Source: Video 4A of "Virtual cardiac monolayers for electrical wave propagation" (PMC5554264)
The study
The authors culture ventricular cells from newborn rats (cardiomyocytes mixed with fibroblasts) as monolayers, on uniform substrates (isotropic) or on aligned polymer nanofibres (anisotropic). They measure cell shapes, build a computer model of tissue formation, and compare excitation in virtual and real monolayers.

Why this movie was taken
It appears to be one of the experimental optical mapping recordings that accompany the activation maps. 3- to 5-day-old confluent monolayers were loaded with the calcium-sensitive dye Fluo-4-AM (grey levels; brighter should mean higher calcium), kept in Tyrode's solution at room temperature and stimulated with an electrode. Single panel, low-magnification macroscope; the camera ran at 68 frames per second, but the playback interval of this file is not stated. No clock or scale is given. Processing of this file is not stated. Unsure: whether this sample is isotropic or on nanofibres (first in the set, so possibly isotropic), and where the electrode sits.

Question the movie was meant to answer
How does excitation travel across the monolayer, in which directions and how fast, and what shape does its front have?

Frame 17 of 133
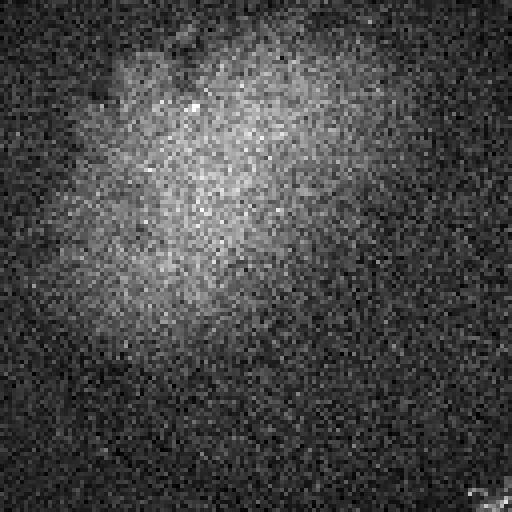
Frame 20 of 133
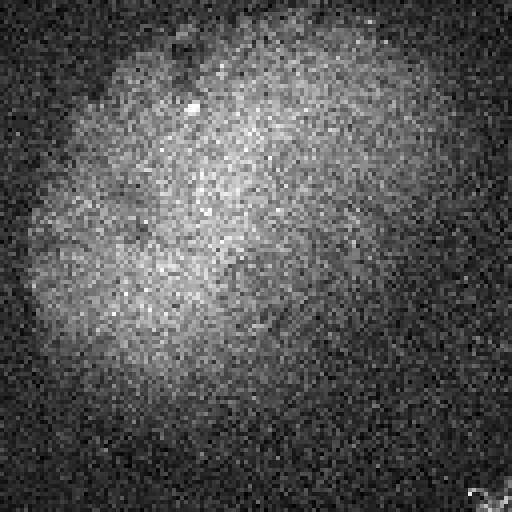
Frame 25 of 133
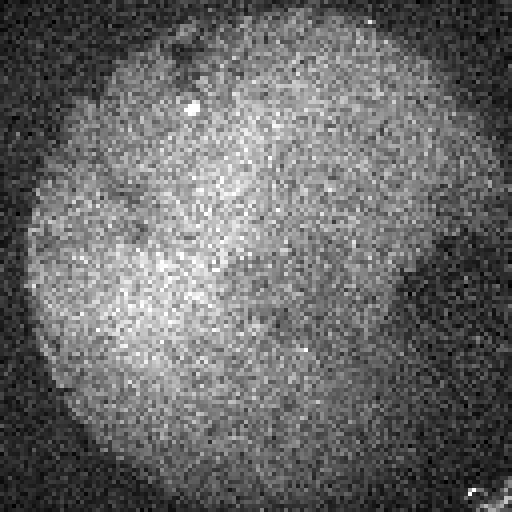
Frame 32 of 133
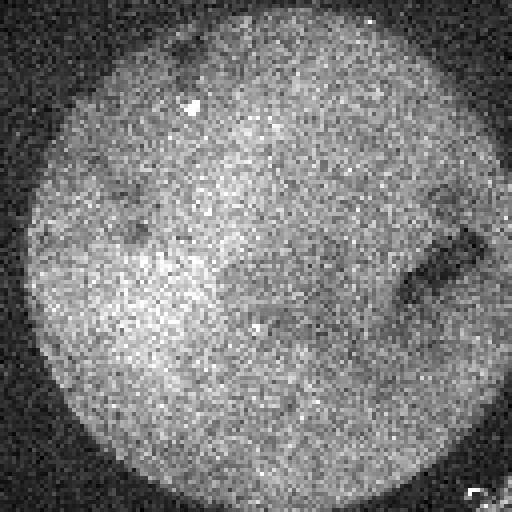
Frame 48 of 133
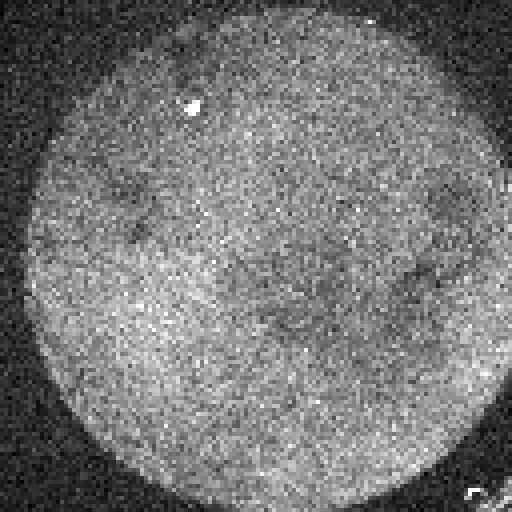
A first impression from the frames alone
A strip blocks the wave on the electrode side, then activates late after the wave has gone round both ends. Seen: the front halts at a sharp angular border by frames 23-27 while tissue on both sides keeps activating. By frame 31 the sector behind is bright and only a narrow dark strip remains, which shrinks by frame 38 to a thin kink at frame 42 and is faint by frame 48. Inference: propagation fails in one direction and probably succeeds, very slowly, from behind or from the outer end. Established: one-way block with slow conduction is a classic substrate for re-entry. None follows here, probably because the tissue upstream is still refractory. An isotropic monolayer would be expected to show a smooth round front, so this is a local structural feature and not an effect of alignment.

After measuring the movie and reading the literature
Late-firing strip in a heart-cell sheet
In one beat of one cultured rat heart-cell sheet, a small strip fires well after the wave has passed along both of its sides, but the recording cannot show whether the strip lets the wave through in only one direction.

What cannot be tested comes first: one beat and one pacing site are recorded, so direction dependence, the key of 'one-way block', is untested; so is the cause, for no stain of this strip exists.

What is seen: a paced wave spreads from upper left across a round sheet of newborn rat heart cells. Near the right rim one strip, about 22 by 7 native pixels, does not fire when the wave reaches it. The first reader's description is correct for this 1 strip.

The file is blended in time as an ImageJ Kalman filter would do. Inverting that filter gives nearly white noise, and the strip survives. The electrode side fires at frame 20.5, the tissue behind at 28.75, the core at 36.0, the outer end at 37.0 and the inner end at about 44. No other late patch exceeds 3 pixels. The core has a fast upstroke and late peak, so the refuting case of a weak, slow rise in step with the front fails for the core. It is not excluded for the inner end, where the rise is slow and small. Fronts pass both ends before the strip fires.

Direction inside the strip is mixed. The inner-middle quarter is ordered from the far side towards the electrode side, as in rear entry; the outer-middle quarter runs the other way. Linear front-entry and rear-entry models cannot be told apart, and a middle-first model fits better. This speaks against entry from the outer end alone. A distal inlet at 31.75 supports rear entry. A possible electrode-side spot at 28.25 would mean a delayed forward crossing, but pixel mixing fits it only somewhat worse and fits most neighbouring border sites as well or better. The remark about upstream refractoriness is inference; calcium does not report it directly.

One other experimental movie exists (4B, nanofibres). It has a sharp-edged corner slab delayed by at least 11 frames, but with no tissue behind it. The simulated movies are not repeats.

Fig 6a and Fig S2c colour this strip in the latest bin and leave two black holes in it; the passages read do not discuss it. The map implies about 8 ms per frame, not 14.7, so the core delay is about 120 or 220 ms. A later paper on the same type of culture describes local block and delayed onward spread (PMC6438583).

Verdict: one real, delayed patch, best read as a local structural fault. It is a new example of a known kind; one-way block is unproven.

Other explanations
1. True one-way block with entry only from behind (a sub-case of the best explanation): for, the distal inlet at 31.75, the core later than the distal side, and the distal-to-proximal order in the inner-middle quarter; against, the opposite order in the outer-middle quarter, no clear win for the linear rear-entry model, and the possible electrode-side spot. Opposite pacing was not recorded. About 30%.
2. In-step firing with a weak, slow calcium rise: contradicted for the core by fast late upstrokes and model fits. The slow rim and SW end may be optical mixing or slow calcium handling; not separated. About 8% for the whole strip.
3. Filter or display artefact: the strip survives filter inversion at gains 0.75 and 0.8. Under 3%.
4. Shading, debris or focus: the strip brightens late, its baseline (about 35-65 grey) is like its surroundings, and it is not seen as a dark object before or after the beat. About 3%.
5. Independent late focus inside the strip: middle-first order would allow it; no positive evidence. About 10%.

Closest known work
Nearest: PMC6438583 (passages opened). Same: type of neonatal rat culture, Fluo-4 mapping, wave blocked at places, goes round, and goes further after a short delay. Differs: many sites at a high share of non-conducting cells; here one strip in an otherwise evenly conducting sheet. Left as new: only this single example and its frame-by-frame timing.
PMC5929561 (passages opened): step delay of 102 +/- 27 ms, or failure, across a fibroblast spheroid; made-to-order 3D tissue, voltage.
PMC5644204 (passages opened): locally seeded progenitor cells give heterogeneous slowing and delayed activation; unidirectional block discussed; electrodes.
PMC6062105 (passages opened): micro-obstacles slow conduction; cites Fast and Kleber on unidirectional block (that paper not opened).
PMC10920281: search abstract only, not opened.

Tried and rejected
Filter artefact: rejected by inversion at two gains. In-step firing: rejected for the core. Front-entry, rear-entry, along-axis, edge-inward and synchronous models: none wins clearly; the quadratic (middle-first) model fits best but has more free parameters. First late-step map was misleading at the electrode-side border because its early time was fixed; replaced by a free two-step fit. Electrode-side spot: tested against mixing and at 21 shifted border sites; suggestive only. For the core, a small early part plus a late step fits slightly better than one late step (SSE 5057 against 5564), probably light from neighbours. 4B dark bar near the electrode brightens weakly and may be the electrode's shadow; not counted.

